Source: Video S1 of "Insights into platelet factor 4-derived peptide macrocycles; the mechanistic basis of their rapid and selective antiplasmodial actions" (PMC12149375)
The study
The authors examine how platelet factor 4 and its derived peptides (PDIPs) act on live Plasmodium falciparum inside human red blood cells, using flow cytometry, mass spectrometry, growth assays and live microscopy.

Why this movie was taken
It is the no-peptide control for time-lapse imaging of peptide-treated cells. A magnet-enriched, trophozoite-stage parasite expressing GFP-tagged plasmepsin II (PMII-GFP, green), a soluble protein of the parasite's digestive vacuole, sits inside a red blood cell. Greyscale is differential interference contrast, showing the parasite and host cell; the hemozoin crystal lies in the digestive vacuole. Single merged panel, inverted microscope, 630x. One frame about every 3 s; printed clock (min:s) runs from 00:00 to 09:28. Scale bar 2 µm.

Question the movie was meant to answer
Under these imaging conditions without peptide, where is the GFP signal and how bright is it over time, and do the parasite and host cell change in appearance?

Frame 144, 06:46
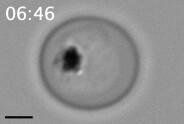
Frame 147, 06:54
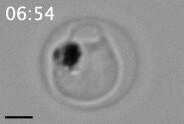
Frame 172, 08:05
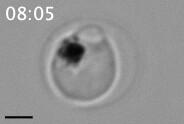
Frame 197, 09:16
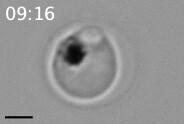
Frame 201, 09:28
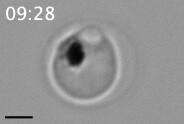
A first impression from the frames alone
A pale rounded compartment occupies space that looked like ordinary host cytosol seconds earlier. At 06:43 no pale body stands out there against the dense cytosol; by 06:54 a rounded, thin-rimmed compartment is present, and it persists to 09:28. A low-density compartment should have been conspicuous against dense host cytosol before lysis. So either it inflated within about eight seconds of host lysis, or it was already there with host-like density and emptied or became visible when the host did. The second option implies a membrane pocket holding, or open to, host cytosol. A vacuolar-membrane outgrowth, a parasite bleb or a pocket at another focal depth are all possible.

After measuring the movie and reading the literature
Membrane bubble appears as malaria-infected cell bursts
In both of the two filmed cells caught losing their haemoglobin, a clear, thin-walled bubble about 1.5-2.5 µm across came into view beside the malaria parasite within about eight seconds; whether it formed then or was only unmasked is unsettled.

What cannot be settled comes first. No membrane label, z-stack or test of closure exists in these files, so the membrane's identity and the cause are untested. What follows rests on two cells, one of them peptide-treated.

The first reader was right about what appears. Before lysis the parasite is a pale disc in haemoglobin-dark cytosol, and the space above it reads 128-133 grey levels, like the rest of the host. Over frames 144-148 the host clears to background. By frames 146-147 a thin-rimmed dome, about 2.4 by 1.4 µm, stands over the parasite and stays to the end. Rim contrast goes from -0.6 ± 0.6 in 143 frames to -8.6 ± 1.1, without overlap. Hemozoin sharpness does not step, so defocus alone is a poor account.

One correction: the dome is not wholly former cytosol. The parasite's upper edge moves inward about 0.5 µm while three other edges move 0-1 px, so the lower dome covers former parasite apex. Its brightest band resembles the general parasite halo.

The other lysing movie repeats the finding, making 2 of 2 filmed lysis events. A ring emerges as that host clears, slides about 1.9 µm along the parasite in some 30 s, and widens from 17-20 to 23 px. When GFP later floods the parasite, the vesicle stays as dark as the ghost, so that one is not parasite cytoplasm. The third movie begins after lysis.

Did it form or was it unmasked? The absent rim beforehand and the shifted edge favour a membrane lifting off, probably vacuolar (about 45%). Against that, both bodies are near full size when first seen, the dome site clears almost in step with the host, and a small bright spot was already present in its footprint. A cytosol-filled pocket that emptied remains a serious rival (about 30%).

Vacuolar protrusions on lysed parasites, blebs, haemoglobin-filled invaginations and egress vesicles are published. What is left as new is live timing in two cells.

The source paper prints the dome in Fig. 4a at 9:00, but its caption gives a shifted parasite and slight defocus, and the text calls untreated cells undamaged. This one representative untreated cell instead lost its host haemoglobin; how many others did is unknown. Imaging a labelled PVM in z-stacks through lysis would decide.

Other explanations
1. Pre-existing thin-walled pocket, loop or vesicle holding or open to host cytosol, which emptied and was unmasked (about 30%). For: host-like density before, near-identical clearing, near full size at first sight in 2 of 2; haemoglobin-enclosing TVN loops and cytosol-filled cavities are known (PMC5007283). Against: no rim in pre-lysis averages; upper parasite edge shifts. In movie 2 the emergence site has no obvious ring before lysis, but high host contrast could hide one.
2. Vesicle of host-cell membrane made at lysis (about 10%). For: the dome abuts the host membrane. Against: both bodies touch the parasite. Not excluded.
3. Lens effect, halo or focus shift (about 8%). The paper's caption offers repositioning and defocus. For: lower bright band is probably parasite halo; focus drifts later. Against: hemozoin sharpness does not step; closed rim; broad host region goes to background level, which blur would not do; mobile ring in movie 2.
4. Parasite cytoplasmic bleb (about 4%). Against: movie-2 vesicle GFP-negative. Untestable in the main movie, whose GFP is gone.
5. Sealed low-density compartment of this size already present (about 3%). Against: upper site had full host density. The small bright spot allows only a smaller precursor.

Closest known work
Nearest: PMC5007283 (opened, passages), exomembrane review. Same: P. falciparum-type parasites freed by osmotic lysis often carry a PVM protrusion; TVN loops encircle haemoglobin; open cytosol-filled cavities exist. Differs: static EM, long slender protrusions. Left as new: live timing, a rounded body visible within seconds of haemoglobin loss, in 2 cells.
PMC6593759 (opened, passages): P. knowlesi PVM bulges/blebs with electron-lucent lumen and haemoglobin-filled invaginations. Differs: fixed, unlysed cells.
PMC5824807 (opened, passages): live P. berghei gametocyte egress; PVM vesicles move freely in the host. Differs: programmed egress, PVM vesiculates before the host membrane opens.
PMC10659167 (opened, passages): NK-lysed P. falciparum cells become translucent ghosts with EXP2-GFP-labelled vacuoles. Differs: vacuoles holding parasites, not bodies beside them.

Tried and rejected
Automated ring search in movie 2 failed in frames 1-10 (locked on to the host rim; control scores overlapped); replaced by wall peaks in a line profile, which start to pair only in frame 8. Clearing kinetics do not separate emptied pocket from new blister. Near full size at first sight went against slow inflation and lowered its probability. Pre-lysis texture at the movie-2 site (SD 1.5-3.0) is no different in kind from other sites (1.5-3.0), but does not exclude a matched-density vesicle. Third movie already lysed. Dome GFP untestable in the main movie. Searches for PVM blistering at accidental lysis or photodamage found no direct match; titles and abstracts of open PMC papers only.

